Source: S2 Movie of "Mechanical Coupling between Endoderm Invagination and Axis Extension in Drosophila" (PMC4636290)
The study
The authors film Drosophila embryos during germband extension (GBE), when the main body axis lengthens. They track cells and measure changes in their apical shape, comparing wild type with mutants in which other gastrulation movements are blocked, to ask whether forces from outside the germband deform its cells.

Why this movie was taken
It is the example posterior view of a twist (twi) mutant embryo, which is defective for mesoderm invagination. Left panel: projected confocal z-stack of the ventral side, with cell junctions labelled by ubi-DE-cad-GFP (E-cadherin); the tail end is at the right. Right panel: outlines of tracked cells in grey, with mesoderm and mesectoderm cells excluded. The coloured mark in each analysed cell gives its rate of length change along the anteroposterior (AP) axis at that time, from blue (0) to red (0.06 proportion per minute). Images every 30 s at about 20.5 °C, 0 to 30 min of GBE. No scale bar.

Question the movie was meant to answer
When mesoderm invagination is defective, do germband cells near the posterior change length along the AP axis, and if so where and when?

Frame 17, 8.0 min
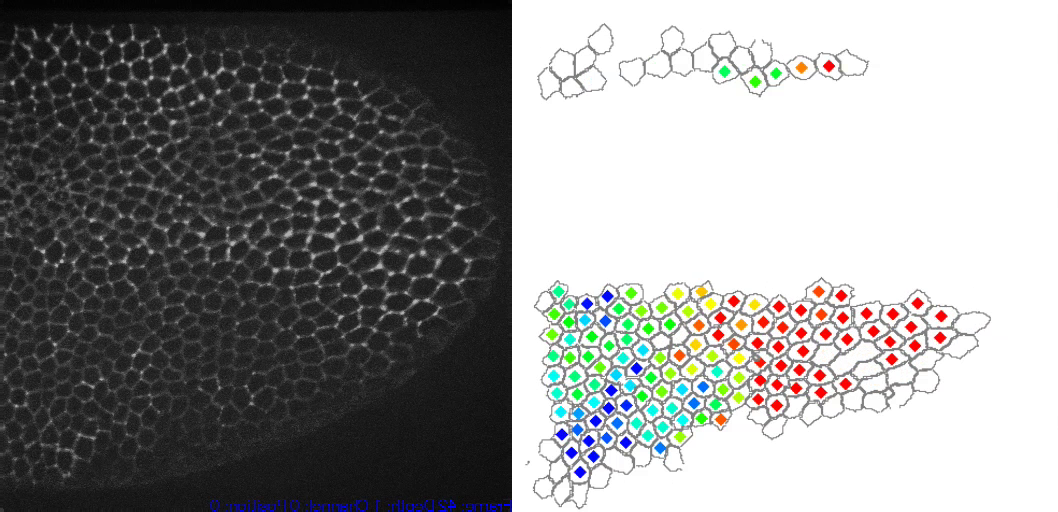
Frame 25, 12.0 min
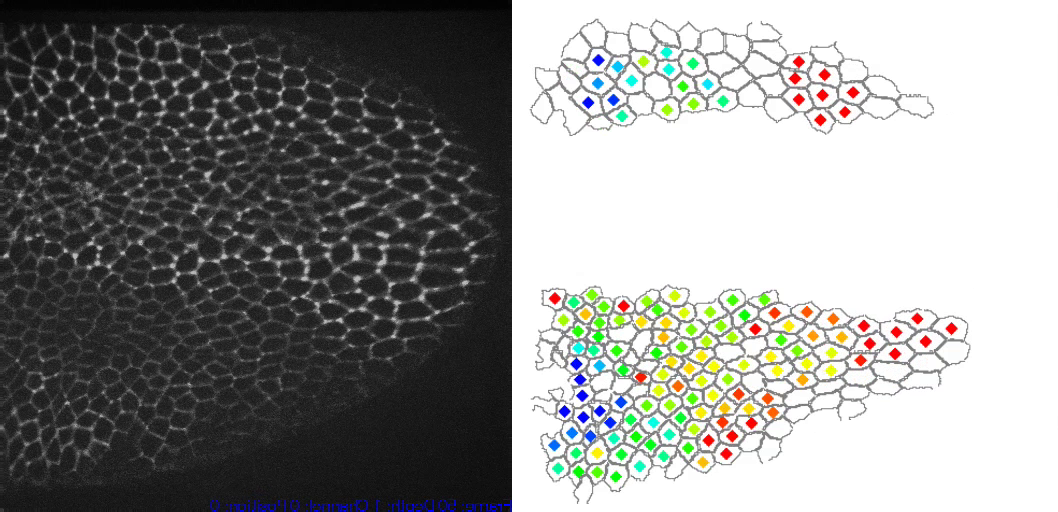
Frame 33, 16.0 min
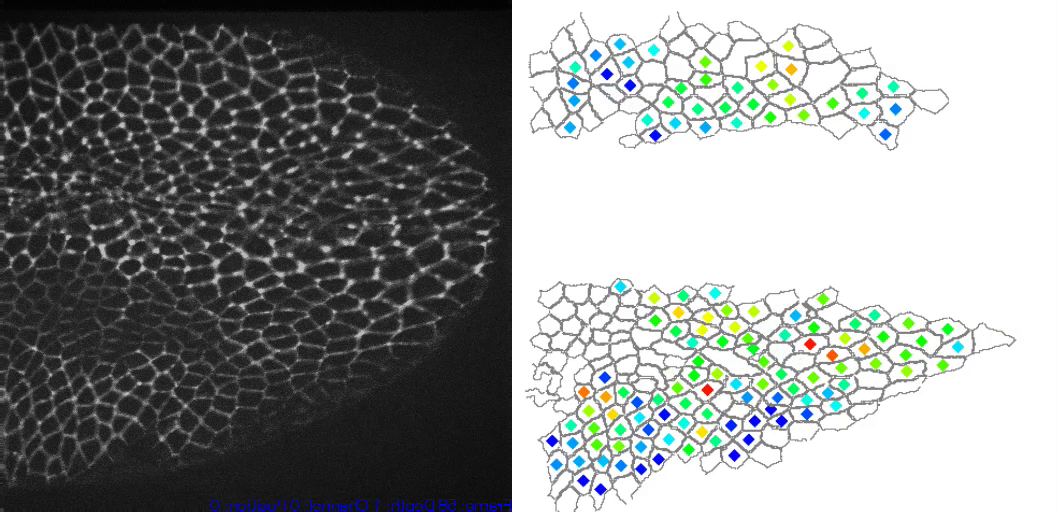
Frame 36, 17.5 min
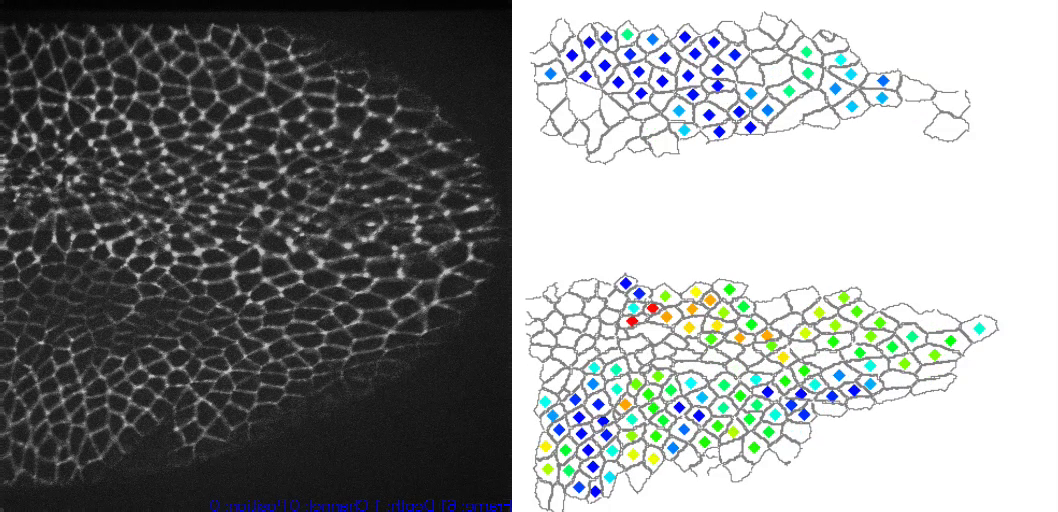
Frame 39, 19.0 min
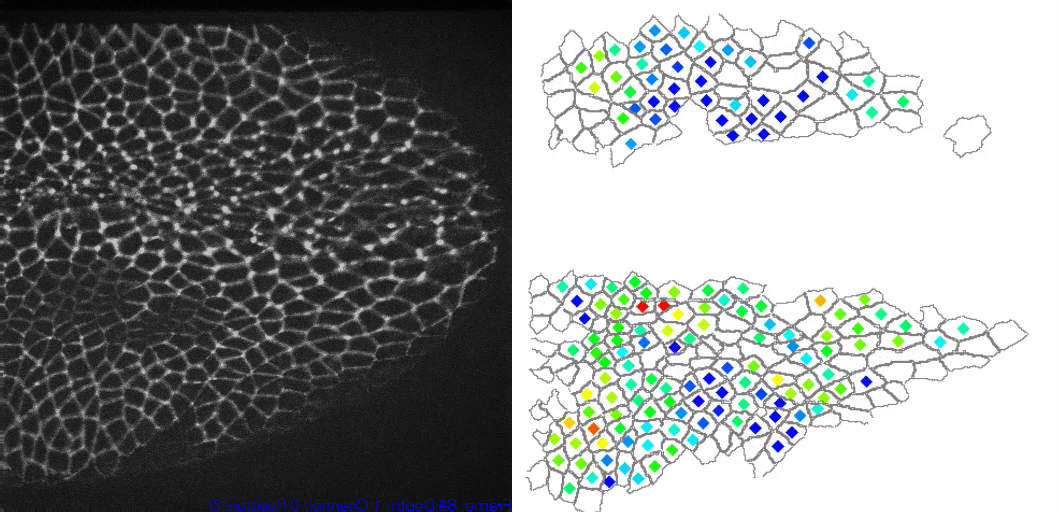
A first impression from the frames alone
An early contractile focus in twist mesoderm, with neighbouring cells fanned around it, several minutes before the pit. Seen: from about 11-12 min a small grainy cluster of crowded E-cadherin signal lies in the midline strip. By 13.5-17 min the neighbouring junctions run toward it like spokes. The notes date the pit to 20.5-21.5 min and do not describe this earlier focus. Known: Twist supports stable apical constriction, and some contractility remains in twist mutants. Inference: a few cells constrict persistently and pull their neighbours, so residual constriction is focal rather than uniform. It could also seed the later inward dip.

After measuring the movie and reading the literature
Local shrinking spot in twist mutant mesoderm
In the one filmed fly embryo lacking Twist, the belly cells that should have folded inwards did not shrink evenly: one small patch lost about half its visible surface in six minutes and its neighbours briefly fanned out around it, but this patch was not where the later pit opened.

What cannot be tested comes first. There is one twist movie, with no myosin marker, no depth and no ablation, so the cause of this event and how often it happens are open. The count is one main focus in one embryo.

In twist mutants the mesoderm stays at the surface. The first reader saw a grainy cluster in this strip at 11-17 min with junctions pointing at it, and proposed focal residual constriction that might seed the later pit.

The cluster is real and moves with the tissue. Between 6 and 12 min, a ring of tissue around it shrinks to 0.41 of its area with one optical-flow method and 0.47 with another, while the midline median expands slightly. No lateral ring in this embryo (0 of 722), nor in Kr lateral tissue, shrinks as much. Before the core becomes too grainy, outlines of its 4-5 cells fall from a median of 277 to 145 px. The fan of neighbours is genuine but brief and not unique.

Several results weaken the case. Flow tracking at the focus is less self-consistent than elsewhere, with a round-trip error of 3.2 against 0.7 px. With the second method 17 of 750 midline rings are as low, some clearly tracking failures, so the focus is not securely the strongest sink of the whole strip. Cell outlines after frame 16 do not show continued shrinkage.

Two parts of the reading are corrected. Shrinkage begins by 3-6 min, before the reported window. And the focus does not seed the pit: at frame 44 it lies at x=151, the dark pit near x=17, in tissue outside the view until about 16 min. After frame 33 shrinkage essentially stops.

The likeliest cause is uneven residual apical constriction. Active contraction and tension are inferred. Cells leaving the surface, or a local dip, are not excluded.

Wild-type, Kr and fog movies show a furrow or closing midline, not comparable unfolded mesoderm. Single frames of other twist embryos look uneven, by eye only.

The source paper leaves mesoderm cells out and, in what was read, does not discuss this. It is expected, however: the same allele shows delayed, inconsistent and reversible constriction in fixed sections, and Twist-depleted cells keep some ratcheted pulses. The addition is a live view of one focus, its timing and size: a new case of a known kind, of modest interest.

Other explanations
1. Cells leaving the surface (ingression, delamination or apoptosis), about 12%. FOR: grainy signal suggests mixed junction depth. AGAINST: gradual, multicellular, grainy patch persists to about frame 49 and no fragments seen. Not excluded.
2. Projection, depth or tracking artefact as the whole cause, about 12%. FOR: outlines fail there and round-trip flow error is 3.2 px. AGAINST: outlines shrink while still resolved (frames 1-16, n=4-5) and two flow methods agree.
3. Passive packing by posterior stretch or neighbouring mitotic rounding, about 6%. FOR: posterior spokes lie along the AP stretch; large cells appear below the focus by frames 33-35. AGAINST: shrinkage comes first and is local. Mitosis itself was not scored.
4. Static debris: excluded, it moves and deforms with tissue.

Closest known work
Nearest: PMC4051702 (opened). twi[1]/twi[1] embryos in fixed sections show inconsistent apical constriction, little displacement, delay to stage 8, and later reversal. Same allele and same uneven, late constriction. Left as new: a live surface view of one multicellular focus, with its size, timing, fanned neighbours and separation from the pit.
PMC4445457 (opened): live twi-RNAi; disordered pulses, some ratcheted, ratcheted pulses enriched for contracting neighbours. Differs: RNAi, ventral-furrow stage, no such focus in the passages read.
PMC7054018 (review, opened): limited shape changes remain without Twist; contractions transient and reversible (cites Leptin and Grunewald 1990, Seher 2007, Martin 2009; originals not opened).
PMC5264015 (opened): snail-dependent unstable pulsing, twist-dependent stable constriction.
PMC4846315 (opened): sna twi double mutants do not constrict apically.
PMC11081494 (opened): twist ectoderm; no mesoderm foci in passages returned.
PMC8284804 (abstract in search only): constriction chains in wild type.

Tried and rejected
Seed of the later pit: contradicted by tracking. Onset at 11-12 min: shrinkage is under way by 6 min. Spokes unique to the focus: no. Strongest sink of the whole strip: not secure, ILK finds 17 of 750 as low. Clear re-expansion: earlier flow divergence turned positive at frames 46-49, but a fresh ring ends at only 1.07, so dropped. Watershed after frame 16: unreliable in the core. A check ranks and its Kr control: set aside because rings left the flow window; repeated with that excluded in a check. Literature searches found no direct report of foci in twist mesoderm.

